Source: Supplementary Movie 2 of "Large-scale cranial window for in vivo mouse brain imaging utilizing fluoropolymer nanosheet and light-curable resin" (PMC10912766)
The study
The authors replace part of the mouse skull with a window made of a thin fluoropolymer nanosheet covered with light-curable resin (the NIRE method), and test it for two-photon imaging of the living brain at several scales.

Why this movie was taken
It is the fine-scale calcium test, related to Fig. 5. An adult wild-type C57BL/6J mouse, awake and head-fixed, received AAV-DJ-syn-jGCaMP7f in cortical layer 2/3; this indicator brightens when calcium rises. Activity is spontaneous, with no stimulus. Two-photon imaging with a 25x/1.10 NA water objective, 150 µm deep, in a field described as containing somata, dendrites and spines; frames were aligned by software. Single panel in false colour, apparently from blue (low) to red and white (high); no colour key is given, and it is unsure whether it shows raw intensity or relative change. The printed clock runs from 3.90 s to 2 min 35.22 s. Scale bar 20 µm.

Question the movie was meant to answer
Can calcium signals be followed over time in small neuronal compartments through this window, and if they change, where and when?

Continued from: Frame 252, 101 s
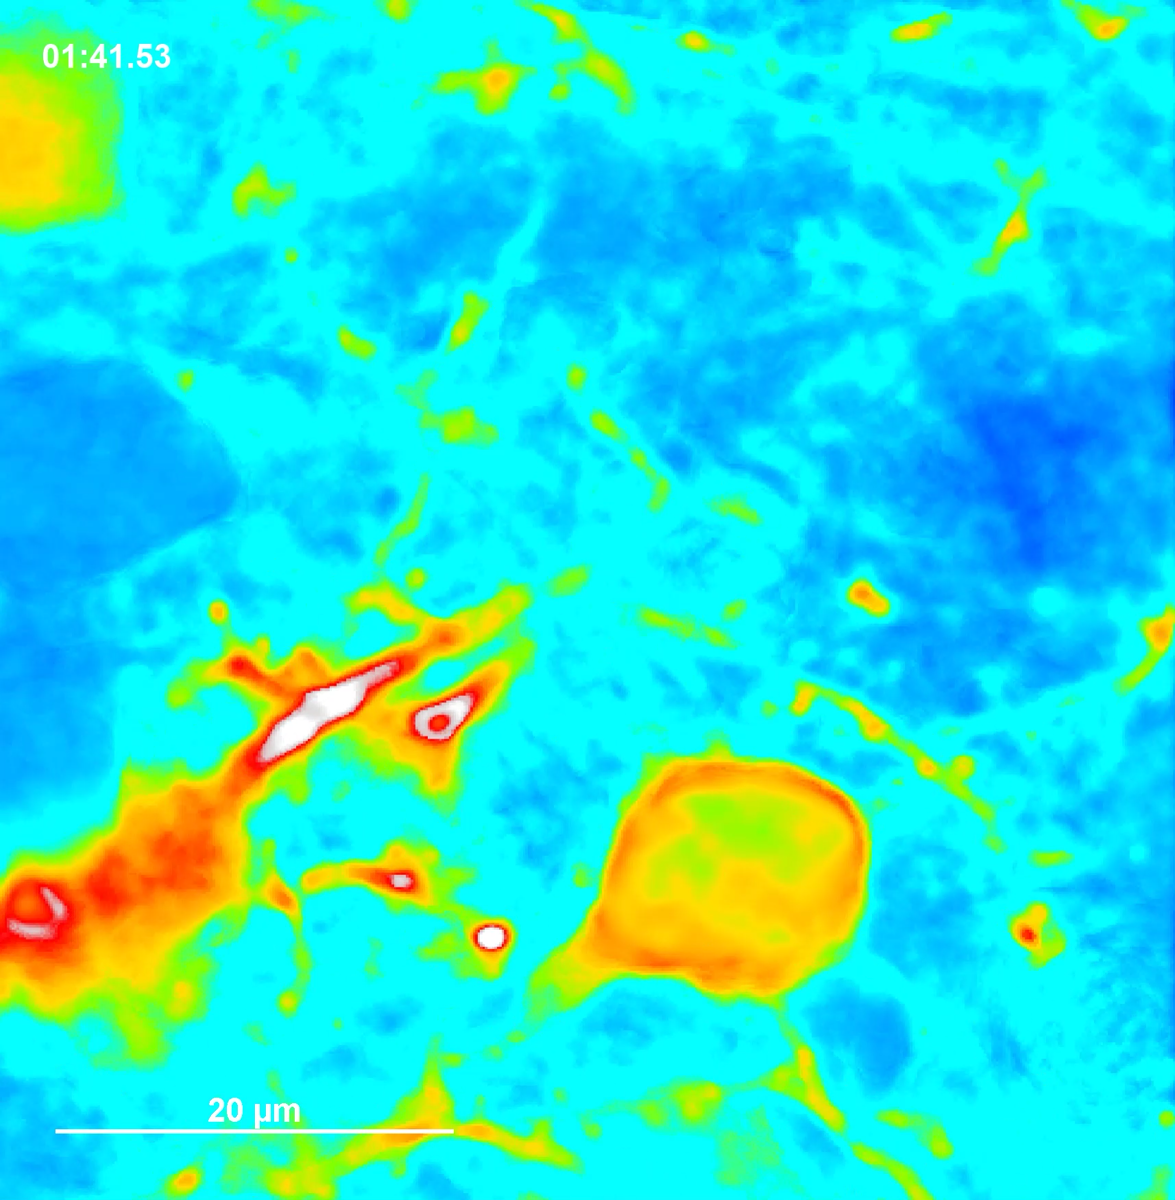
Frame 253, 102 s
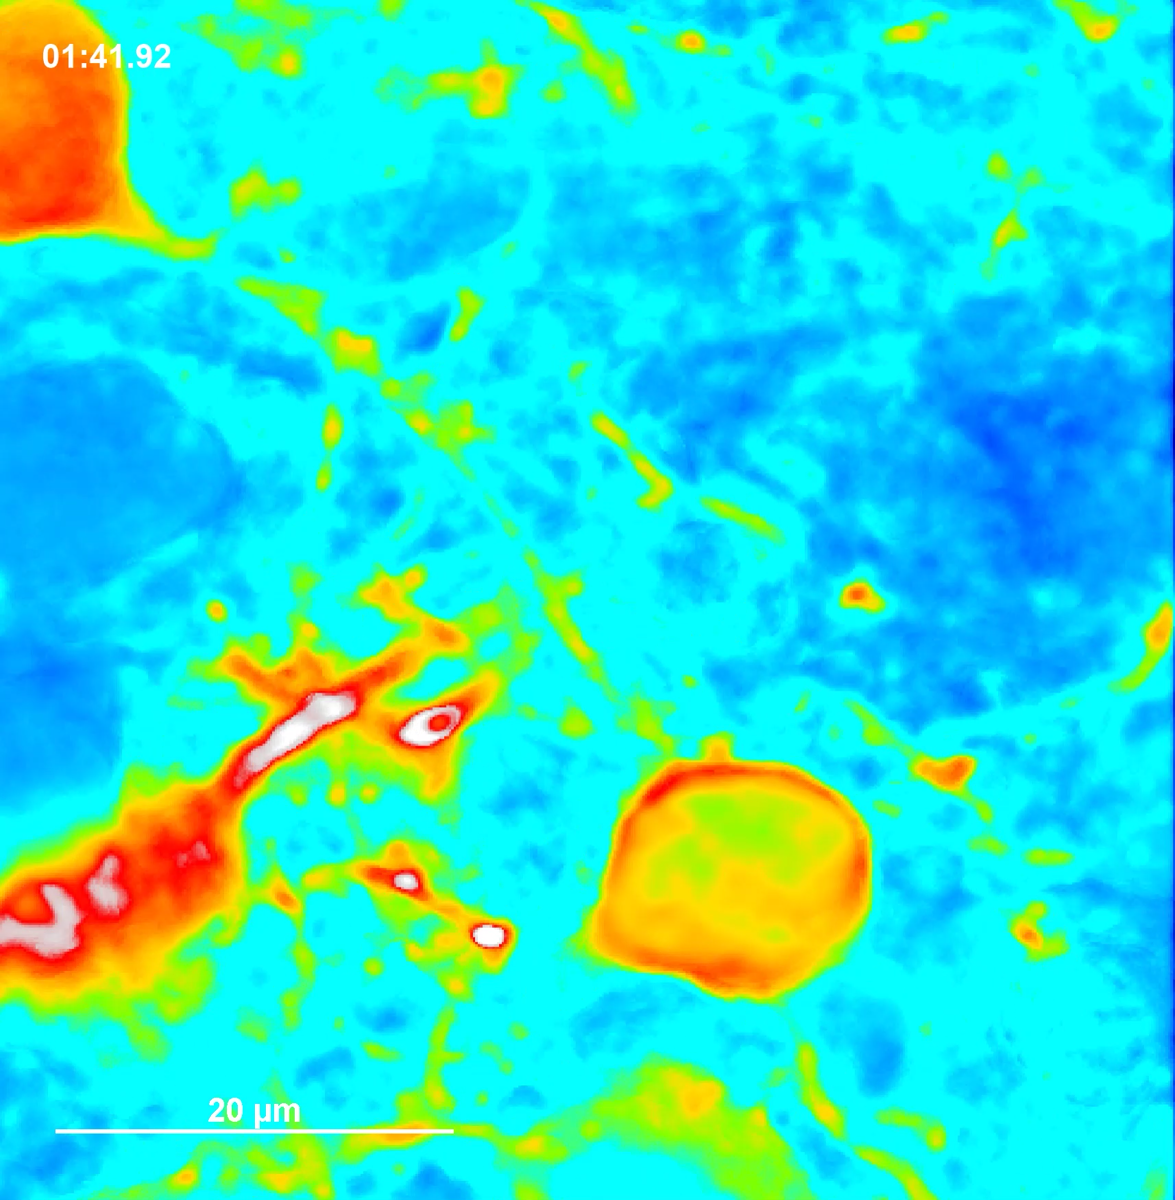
The first neuron has fired again while the third cell's calcium is still building in its soma. In about 0.4 s the first soma reverses its decline and brightens throughout. A dendrite shines from its lower corner for roughly 20 µm, and a fainter thread continues toward the second soma. This fits new spikes back-propagating into the arbor, but the thread may belong to the second neuron and does not demonstrate a synapse.

In the third cell, saturated patches spread within the body, while the thick process stays saturated and its finer side branches dim slightly. That supports a bulky soma still accumulating calcium, or its indicator lagging, as thin branches begin to clear.

A fourth cell is probably joining. A broad, dome-shaped body, cut by the lower edge of the field below the second soma, had begun to brighten at about 101 s and is now clearly raised; its width suggests a cell body rather than a dendrite.

The second neuron's rim brightens slightly at its upper edge, but its lower-left process drops out in this one step, so a slight shift of the tissue probably contributes. That cannot easily explain the large rises in the first soma and the lower body. Both left neighbours stay dark, so recruitment remains selective.

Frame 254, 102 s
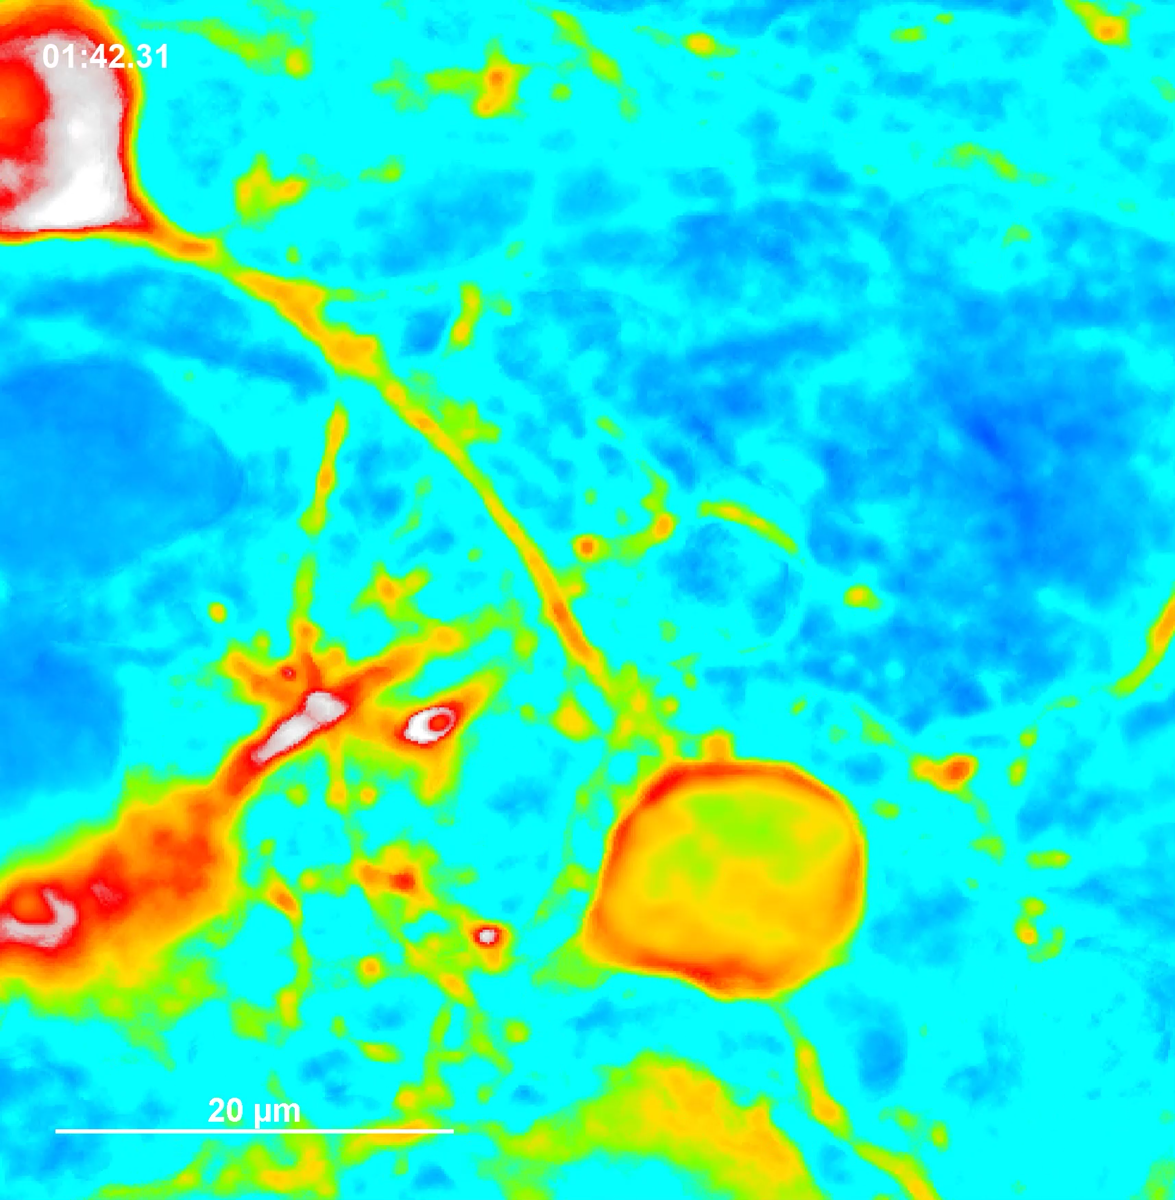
The first neuron's burst is still building, and its calcium now fills the dendrite as well as the soma. Within 0.4 s the soma goes from high to saturated, except for a dimmer part that is probably its nucleus, while the dendrite becomes one continuous bright process of about 33 µm, ending beside the second soma. The steep daughter branch brightens with it. More spikes back-propagating along the arbor, plus indicator lag, explain this best.

The thread I hesitated over at 101.9 s brightens in step with the first neuron, so it belongs to it; it passes close to the second cell, but that does not show a synapse. The second soma's interior is at its measurement ceiling and says little.

The fourth cell body at the lower edge is still climbing. The third cell has passed its peak: saturated patches shrink in its soma and thick process, fitting clearance once spiking slows. Its decline as the first and fourth cells rise shows offset firing, which a small focus shift could not easily produce. The curved neurite and the dendrite beside the second soma have also begun to rise. Both left neighbours stay dark.

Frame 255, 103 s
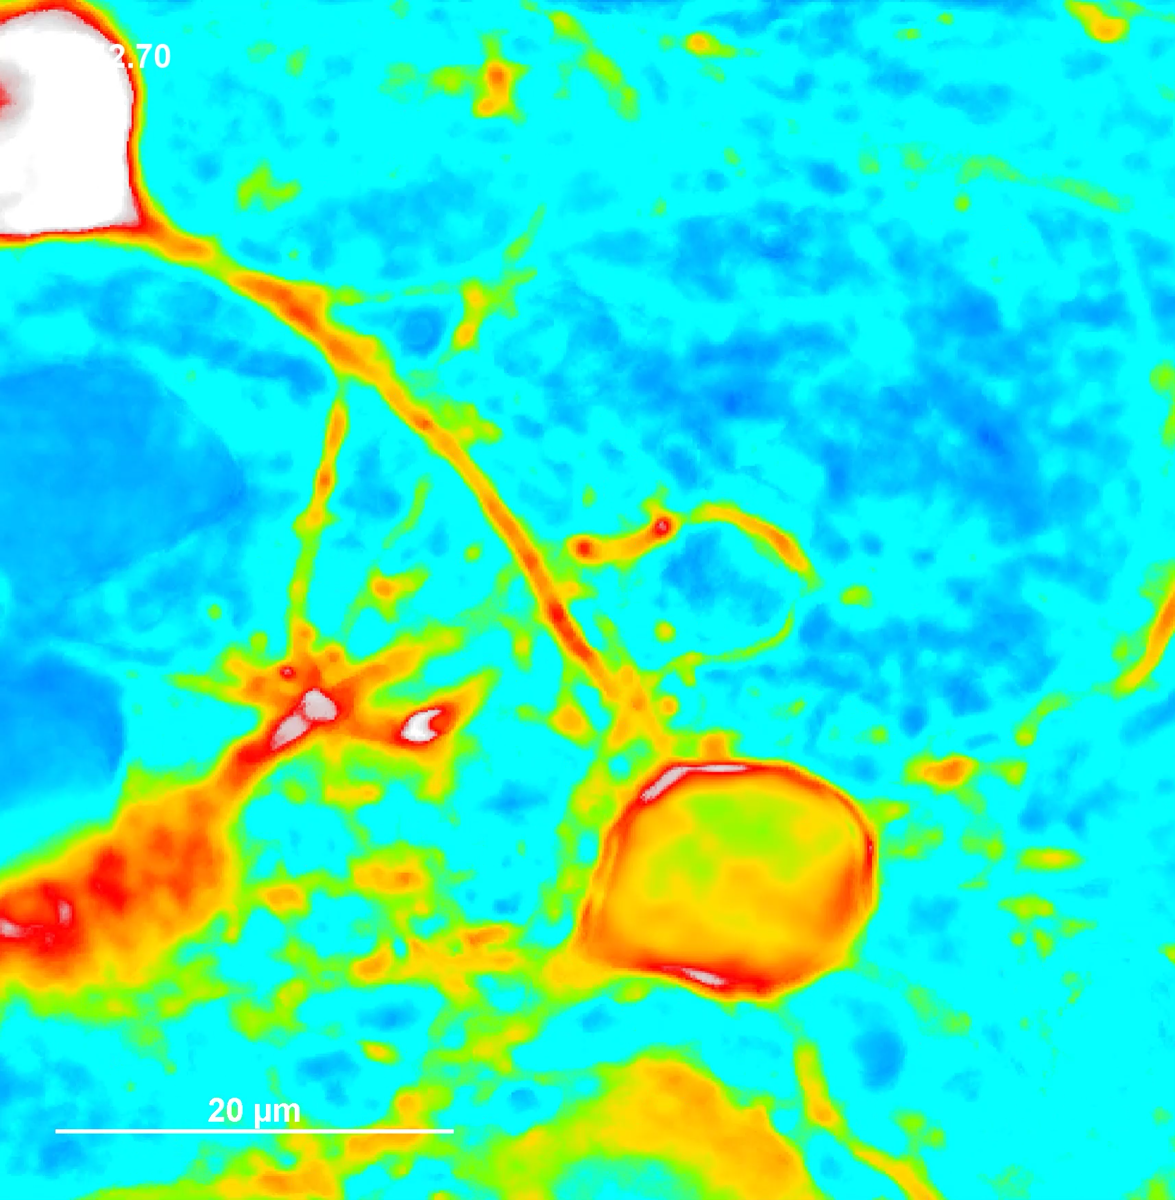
The first neuron's calcium is still climbing, and the second has probably begun firing again. Over about 0.4 s, saturation spreads across nearly all of the first soma, including most of the dimmer part I took for its nucleus; calcium entering the nucleus, or bright cytoplasm above or below it, could explain this. Its main dendrite brightens along its length, and the daughter branch becomes nearly continuous, fitting further back-propagating spikes plus indicator lag.

In the second neuron, the cytoplasmic rim rises to saturation in places and the dendrite leaving its lower-left corner brightens, as expected for new spikes. The inner soma, including the nucleus, cannot show a rise because its signal is already at a ceiling.

The third cell keeps clearing calcium, with saturated patches shrinking, while the fourth cell's body at the lower edge goes on brightening. The curved neurite about 13 µm long above the second soma, the one active at 4 s, brightens together with the dendrite beside that soma and a process at the right edge. All three also rose together at 4 s, which points to renewed activity rather than refocusing. Both left neighbours stay dark.

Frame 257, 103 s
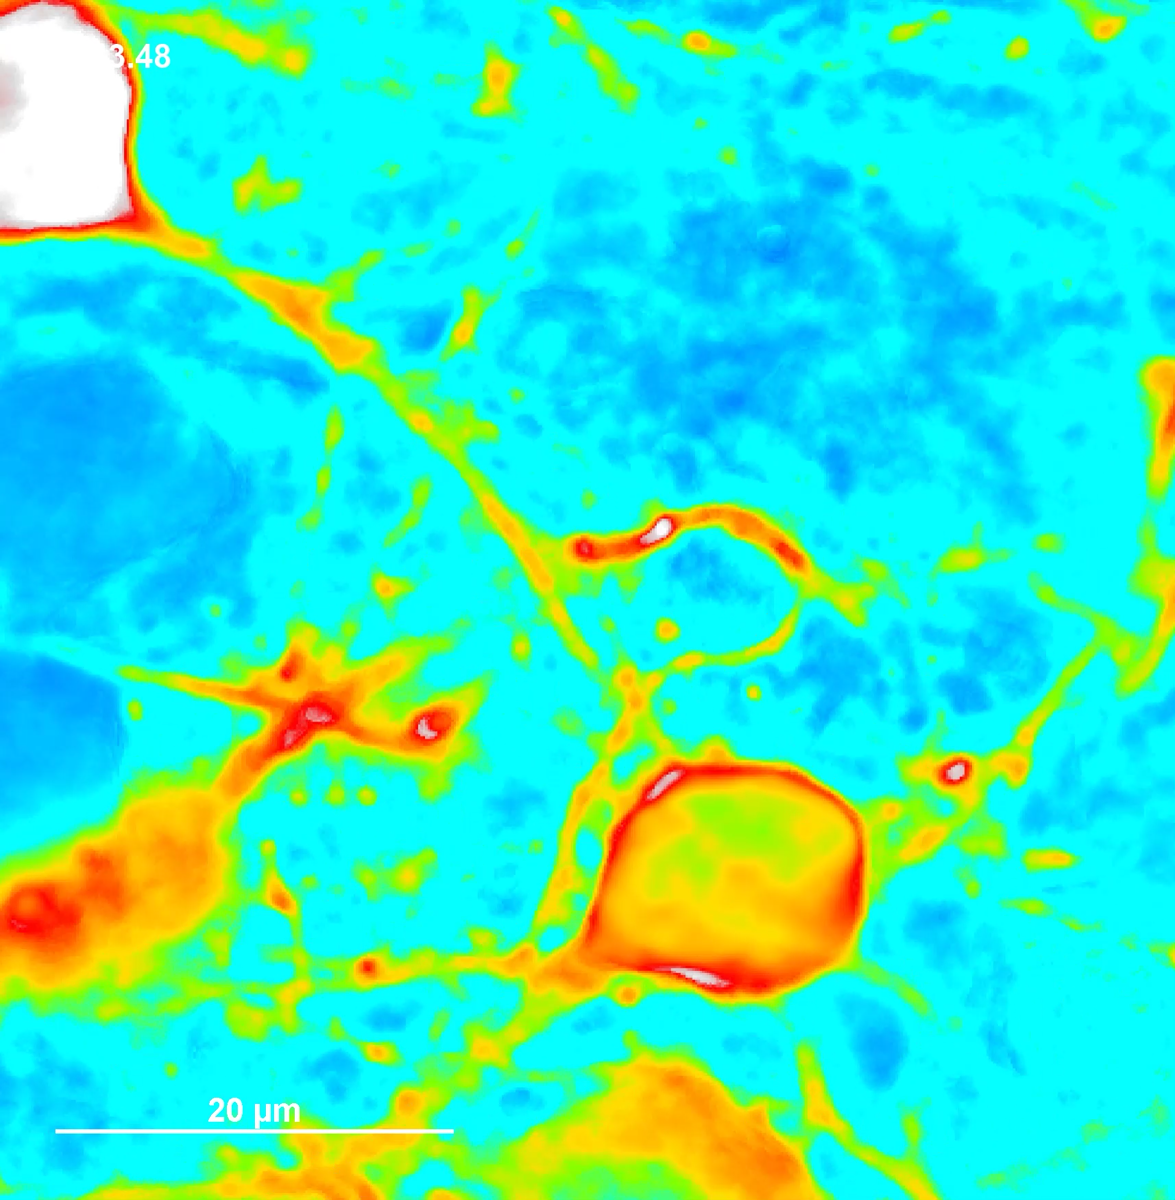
The first neuron's dendrites have begun clearing calcium while its soma stays saturated, so its spiking has probably slowed. Over about 0.8 s the main dendrite dims along its length and the steep daughter branch breaks into faint pieces. The dim spot in the soma keeps filling, fitting a slower rise in its nuclear region, though saturation hides any somatic decline. The third cell keeps recovering in both soma and thick process. The second's interior remains at its ceiling, and the fourth cell's body at the lower edge is nearing its maximum.

The curved neurite above the second soma does the opposite, brightening stepwise along its length until one spot saturates. The dendrite beside the second soma and the right-edge process climb with it, and a spot to the right of that soma saturates within 0.4 s. This rise across separate branches fits a single neuron's arbor filling with calcium, or several neurites sharing strong input, better than refocusing.

The process beside the second soma strengthens as the first dendrite fades, so the junction seen there is a crossing and not the first dendrite's fork. Both left neighbours stay dark.

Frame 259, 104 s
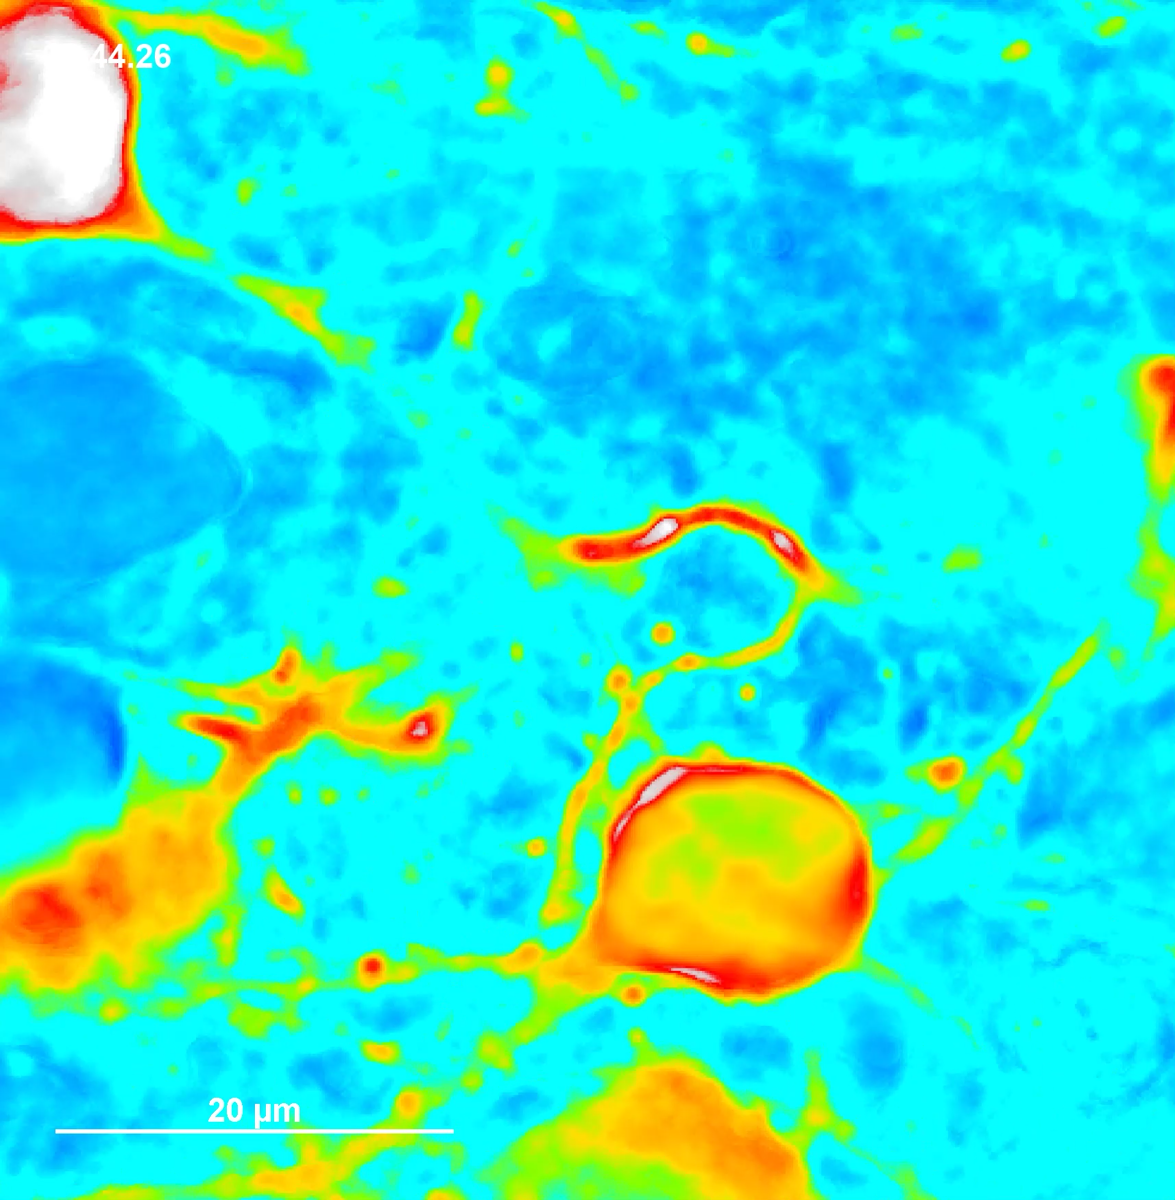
The first neuron is now clearing calcium from its soma as well as its dendrites, so its burst has probably ended. Over about 0.8 s its main dendrite breaks up and fades. The thin far part nearly disappears, while a thicker stretch about 10 µm from the soma keeps a moderate signal, as expected if pumps empty thin segments fastest. The soma's saturated area recedes from its edges, and the dim nuclear spot reappears. Surrounding neuropil also dims.

The curved neurite stays active: a second spot along it saturates as the first neuron's dendrite fades. Its thin continuation loops back into the process beside the second soma, which keeps its signal, so curve, loop and side process are probably one dendrite. The saturated spot right of that soma falls, so its event was brief.

The third cell's thick process recovers further, but a spot beside it stays saturated. That spot was already saturated at 99 s, before the third cell fired, so it belongs to the crossing spiny dendrite, whose own activity is ending more slowly. The fourth cell's body stays high. The second neuron's steady outline argues against a large focus shift. Both left neighbours stay dark.

